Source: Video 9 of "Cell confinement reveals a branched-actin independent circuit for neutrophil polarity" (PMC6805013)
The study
The authors use CRISPR to knock out HEM1 (which removes the WAVE complex, an activator of Arp2/3-driven branched actin assembly) or ARP2 in human neutrophil-like cells (differentiated HL-60), and test how these cells organise their shape and movement in different mechanical environments.

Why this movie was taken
It follows F-actin at high time resolution in a WAVE-null cell under confinement. The cell expresses Utr261-mCherry, an actin-binding fragment of utrophin that associates with cortical actin networks (grey; brighter means more F-actin marker). Cells sit on fibronectin-coated glass under a PDMS device whose height is set by vacuum (for strong confinement, below 5 µm; the height for this cell is not stated separately). The medium contains 10 µM caged fMLP, a chemoattractant; for the matching figure it was released with UV light before imaging. Single panel, one confocal plane per frame, 1 s between frames, printed clock 0 to 185 s. Scale bar 10 µm.

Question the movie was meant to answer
How do the cell edge and the F-actin near it behave over time in a confined cell without WAVE complex?

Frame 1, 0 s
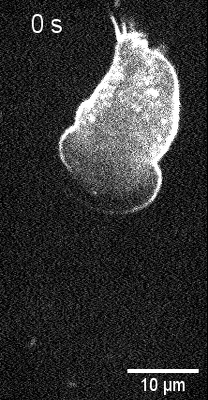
A neutrophil normally crawls by building a thin, branched-actin lamellipod at its front: Rac activates the WAVE complex, which switches on Arp2/3, while myosin II contracts the cortex at the sides and rear. This HL-60 cell lacks HEM1 and so has no WAVE complex, and it is squeezed between fibronectin-coated glass and PDMS. The movie asks what advances the edge when that route is missing. One alternative, known from other confined cells, is blebbing: contraction pressurises the cytoplasm, and membrane bulges out where the cortex is weak or detached, until actin reassembles beneath it.

The cell is already polarised. Utr261 marks a thick actin cortex along both flanks and the narrow end, where thin spikes look like retraction fibres, so this end is probably the rear. The opposite end swells into a broad, smooth lobe beyond a notch in the flank. Its cortex thins toward the tip and is almost undetectable along one stretch, and its interior carries less marker than the cell body. No actin-rich, ruffled lamellipod is visible there. This fits a recently expanded bleb whose cortex is only partly rebuilt, but a single frame cannot show expansion, and Utr261 may under-report freshly assembled actin.

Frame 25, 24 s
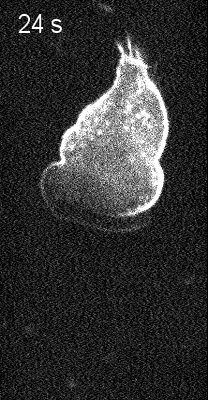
The front advances by blebbing, which strengthens the first reading: the faint-cortex stretch seen at 0 s is where membrane gives way. Its barely marked rim swells back along the flank from about 2–6 s and by 12 s reaches the end of the well-marked side cortex. Meanwhile F-actin thickens along the neighbouring tip until about 20 s, as expected of an older bleb rebuilding its cortex. This does not hold the membrane: from about 21 s it lifts off that tip too, just when the cortex there is most strongly marked. The separation starts at the side bulge and runs along the tip at roughly 1–2 µm/s, leaving the bright cortex as an inner arc behind a dim gap up to about 2 µm wide. An edge outrunning its dense actin points to pressure rather than polymerisation pushing directly. The sideways run suggests that detachment spreads like a tear, probably as membrane–cortex links fail in turn, although links are unlabelled; the faint outer rim may be the first actin to reassemble.

The rear tip retracts about 3 µm, narrowing and trailing fibres. Myosin contraction there probably drives cytoplasm forward, though neither myosin nor pressure is measured. Near the rear, a bleb-like bud about 1 µm wide seen at 4 s gains F-actin and is reabsorbed by about 12 s, so protrusions persist mainly at the front.

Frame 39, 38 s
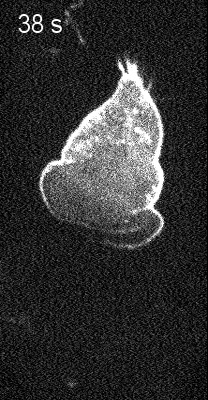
The front continues blebbing where the last detachment ran out. The rim that was faint at 24 s gains F-actin over the next 4–5 s, so it was indeed a cortex starting to reform. The separation reaches the thick flank cortex by about 28 s, and from 29 s a weakly marked bulge swells at that end of the rim, spreading about 2 µm beyond it by 33 s. The former rim stays nearly in place as an inner arc and dims somewhat, as does most of the older arc behind it, which suggests that abandoned cortex disassembles.

The side lobe shows the other phase: its F-actin thickens gradually but strongly by 36–38 s while its edge barely moves. Rebuilt cortex may slow expansion here, but the dense tip that lost its membrane at 21–24 s shows that thick cortex alone does not prevent it. The actin regrowing here does not need WAVE. In other cells the formin mDia1 and Arp2/3 build most of the bleb cortex (PMC4110400), so formins or Arp2/3 switched on by another activator are possible sources.

The rear tip moves forward another 2–3 µm, and the adjoining flank smooths, consistent with continued contraction.

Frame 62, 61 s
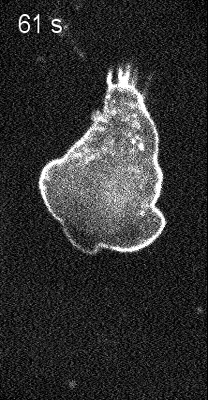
The neutrophil blebs again in the only weakly marked part of its front, between the two rebuilt lobes. Over the first 8 s the tip rim thickens and the inner arcs fade to a few specks, which supports the idea that abandoned cortex disassembles. From about 48–50 s, membrane swells beside that rim, reaching roughly 2 µm by 57 s with little F-actin at its edge. The strongly marked tip and side lobe barely advance, so outflow probably goes mainly to the weak gap, whether because rebuilt cortex is stiff or because its membrane is better attached. By 61 s the new bleb's edge has gained F-actin, again without WAVE, although it remains fainter than its neighbours.

The rear tip moves forward about 1.5 µm, mostly after 50 s, and becomes blunt while its fibres stay attached. The flank flattens inward, consistent with contraction pushing cytoplasm forward. A small, ragged, actin-bearing bud grows there from about 58 s; it could be a bleb or cortex buckling during retraction.

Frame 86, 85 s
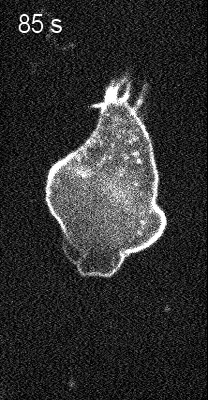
The neutrophil keeps advancing by blebbing, now as a chain in which each new bleb starts beside the last. By 65 s, weakly marked membrane bulges out of the notch between the third bleb and the strongly marked tip. In Dictyostelium, blebs favour such concave edges, where membrane tension helps detachment (PMC5532237), so shape as well as weak cortex may set this site. The rim has gained F-actin by 69 s, but already membrane is swelling ahead of it and then from its side, leaving that rim as an inner arc. The arc is mostly gone by about 80 s while the next rim strengthens steadily, so cortex is rebuilt within about 4–8 s and dismantled within about 10 s. From about 83 s another faint bleb lifts off the adjoining edge, with the old cortex still behind it at 85 s.

The leading edge gains about 3 µm through this narrow outlet, nearly all by 74 s, while the well-marked tip hardly moves and the broad side lobe draws slightly inward. Pressure-driven outflow seems to use one small opening at a time.

The rear advances about 2 µm, its flank turning concave as the ragged bud is reabsorbed. One tail fibre swings sideways abruptly at about 79 s, probably after losing its attachment.

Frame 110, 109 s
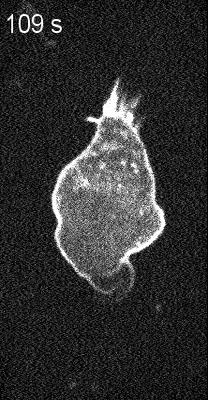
The neutrophil pauses to rebuild its front, then blebs again. The bleb that was faint at 85 s expands slightly by 89 s and gains F-actin until, by 97 s, continuous cortex spans the front, whose edge barely moves during this time. From 98–99 s membrane lifts off this tip as a barely marked bulge. By 103 s another bleb swells beside it, in the notch toward the dense lobe that formed the earlier tip, and by 105 s the first bulge has a visible rim. By 109 s the second rim has gained F-actin too, with the old cortex still present as an inner arc. The front gains about 3 µm, almost all after 97 s.

The rear keeps advancing during the pause, by about 1 µm, so contraction probably continues and pressure may build until membrane detaches. Because this release, like the one at 21–24 s, leaves a visibly rebuilt tip behind, local membrane attachment, not measured here, may matter as much as the amount of cortex. A second tail fibre bends and shortens from about 99–101 s, consistent with lost adhesion.

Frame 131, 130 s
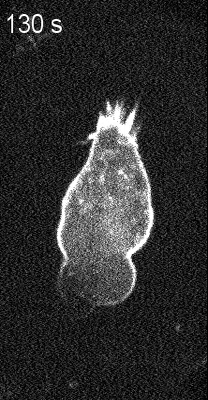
The neutrophil pushes a large bleb front out ahead of its contracting body. Between 109 and 116 s the tip blebs merge beneath one F-actin rim while the old inner arc fades. Marker rises in the previously dim bleb interior only some seconds later, so cytoplasm may enter more freely once that barrier disassembles, though slow spread of actin-bound marker would look similar. By 116–120 s membrane also lifts off the flank on the far side of the tip from the dense former-tip lobe, although well-marked cortex had lined it. That cortex lingers briefly as an inner arc and is mostly gone by 126 s, again suggesting that blebs start where membrane attachment fails. By 130 s a very faint bulge spreads from this side ahead of the tip, while the opposite rim has gained F-actin, again without WAVE.

The front widens more than it advances. Behind it the former-tip lobe flattens inward, the body narrows and the rear tip moves forward about 2 µm, consistent with contraction driving cytoplasm through the neck. The neck marks where surviving thick cortex meets new bleb.

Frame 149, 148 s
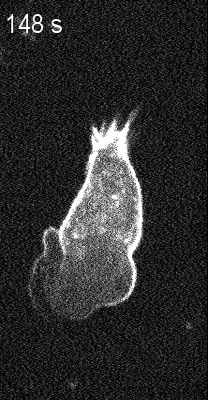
The neutrophil's membrane now peels back past the neck, alongside the densest cortex of its body. The faint side bulge gains a thin rim and spreads around the tip by 136 s. Between 136 and 139 s a narrow, dim pocket appears several micrometres further rearward. The thick flank cortex remains as its inner wall, so lost membrane–cortex attachment probably matters more here than thin cortex, although one plane cannot exclude a bleb folding back beside the flank.

The pocket's rim gains F-actin by 142 s, again without WAVE. By 145 s membrane swells sideways beyond its forward part, leaving that rim as an inner arc, while the rearmost part persists as a finger-like pocket with a strengthening rim. The opposite, well-marked front lobe barely advances, so outflow turns the front sideways.

The body narrows and its rear tip advances about 2 µm, while the lateral tail fibre and its stub are reabsorbed, consistent with continued contraction and adhesion release.

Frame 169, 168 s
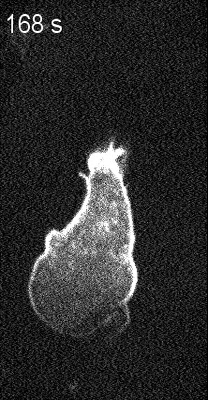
The neutrophil carries its blebbing back round to the opposite side of the front. By 155–158 s the side bulge's rim gains F-actin, again without WAVE, while its dim margin fills slowly. Thin membrane swells round the tip from 153–155 s, and by 162–165 s another bleb emerges beside the well-marked lobe, leaving the previous edge as an inner arc; its rim gains F-actin by 168 s. The front gains about 2 µm. The rearward pocket shrinks into a bud with a thick rim, and the dense cortex that walled it off largely disappears by about 152 s, so even flank cortex seems to be dismantled once membrane has left it.

F-actin also gathers in a band across the neck, between the bud and the opposite notch, from about 158 s; it is sharpest at 163–164 s, then moves forward and fades. In confined melanoma cells, myosin concentrates at the bleb neck (PMC8253594), so this could be a contractile collar, or cortex folding into the plane.

The rear advances slowly, then faster after 161 s as its tail spikes collapse into a compact F-actin mass, probably because adhesions release under contraction. The adjoining flank turns concave. A fibre there swings from pointing forward to pointing rearward while its tip stays nearly fixed, as if anchored while the body slides past.

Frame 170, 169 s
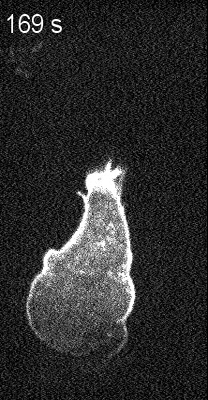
The neutrophil barely changes in this second. Its rear F-actin mass, anchored side fibre, flank bud and front lobes are all displaced together by nearly 3 µm, the same amount within error at rear and front. The field had already wobbled slightly over the previous two seconds, and a fixed speck on the substrate leaves view as this displacement would require. This is therefore most likely a jump of the imaged field, not a sudden surge of migration: the cell's own rear and front had been moving only about 0.1–0.3 µm per second. Relative to the cell body, the rear has not contracted measurably and the tail spikes keep their form.

The newest bleb, beside the well-marked lobe, holds the F-actin in its outer rim and scarcely advances. The inner arc of abandoned cortex looks more broken than at 168 s, but it was just as broken at 167 s, so this step alone cannot show further disassembly.

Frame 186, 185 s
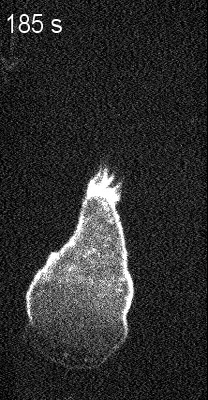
The neutrophil ends the movie still blebbing, now across almost its whole front. The newest bleb spreads round the tip by 174–177 s, with a thin rim outside the previous cortex. That older arc breaks into specks as the new rim gains some F-actin, again without WAVE. From about 180 s, barely marked membrane also lifts off on the far side, exactly where the thick flank cortex stops, and by 185 s one faint front joins both sides. The tip gains roughly 2 µm.

The rear advances about 1 µm. Its side fibre collapses into the flank by 172–174 s, probably after its anchor failed, while the compact F-actin mass again trails a fan of spikes, suggesting that some adhesions still hold. The flank bud flattens into thickened cortex, and the neck smooths as lobe and body merge.

Across 185 s, then, this WAVE-null cell keeps advancing by membrane release and cortex turnover, with no visible lamellipod. Rear contraction remains the probable, unmeasured, pressure source.

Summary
This polarised, confined WAVE-null neutrophil moves by repeated blebbing. Membrane swells away from its F-actin cortex, a new cortex forms beneath it, and the abandoned cortex disassembles. A faint rim swells along the flank by 2–6 s. From 21 to 28 s detachment sweeps along the tip at roughly 1–2 µm/s, leaving behind cortex that had just reached its strongest marking. New rims gain marker within about 4–8 s at the fastest; abandoned arcs fade over about 10 s or more. At 48–85 s blebs start in weakly marked gaps and notches beside earlier blebs. After a rebuilding pause at 89–97 s, membrane again lifts from a well-marked tip. At 116–145 s blebbing spreads to the flank and past the neck, so weak cortex is not the only starting point. Blebs return to the opposite side at 155–168 s, as an F-actin band briefly crosses the neck, and span most of the front by 185 s. The rear narrows and advances almost throughout, gathering F-actin. Myosin contraction probably supplies the pressure. The front gains about 17 µm by 168 s, before a field jump of nearly 3 µm.

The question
Without WAVE complex, the confined cell's edge advances in smooth, rounded bursts that outrun dense F-actin. The old cortex stays briefly as an inner arc (24, 109 and 168 s) and then fades, while the new rim changes from barely marked to well marked. Rebuilt edges often stall as neighbouring membrane bulges (61 s). No ruffled lamellipod appears, although utrophin probes label lamellipodia poorly (PMC10976963). The movie answers the descriptive question clearly for one cell, most directly at 20–28, 98–116 and 136–145 s. It answers the mechanism only partly: membrane, myosin and pressure are unmarked, and one plane hides the rest. It contains no wild-type cell. The study's other confined movies carry a Rac reporter instead: a WAVE-null cell also advances by rounded lobes, whereas one wild-type cell has a scalloped, reporter-rich veil and another a smoother front. That fits the reading but cannot show that WAVE loss causes this F-actin behaviour.

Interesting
1. Detachment spreads sideways from the edge of the last bleb (21–28, 136–139 and 142–145 s), and several blebs start in a notch (65 and 103 s). It may spread like a tear, with concave shape helping, as in Dictyostelium (PMC5532237). Confidence is moderate. Imaging membrane with labelled ezrin or another linker, and testing constitutively active ezrin, would show whether attachment sets the site.

2. Bleb interiors stay dim after membrane has left the cortex. In the 98–125 s bleb, marker rises a few seconds after the inner arc fades, but the 70 s bleb stays dim for more than 20 s after its arc has gone. The abandoned cortex may act as a sieve, but slow spread of actin-bound marker or a thinner bleb could also explain this. Confidence in a sieve is low. Inert tracers of different sizes, or jasplakinolide to stabilise the arc, would test it.

3. The rear creeps forward by under 1 µm while the front stalls (89–97 s), before membrane lifts from the rebuilt tip at 98–99 s. Contraction may load pressure until attachment fails. Confidence is low, because this is one episode and volume is unknown. Myosin imaging with volume measurement, and acute blebbistatin (the non-phototoxic form), could test whether contraction sets the interval.

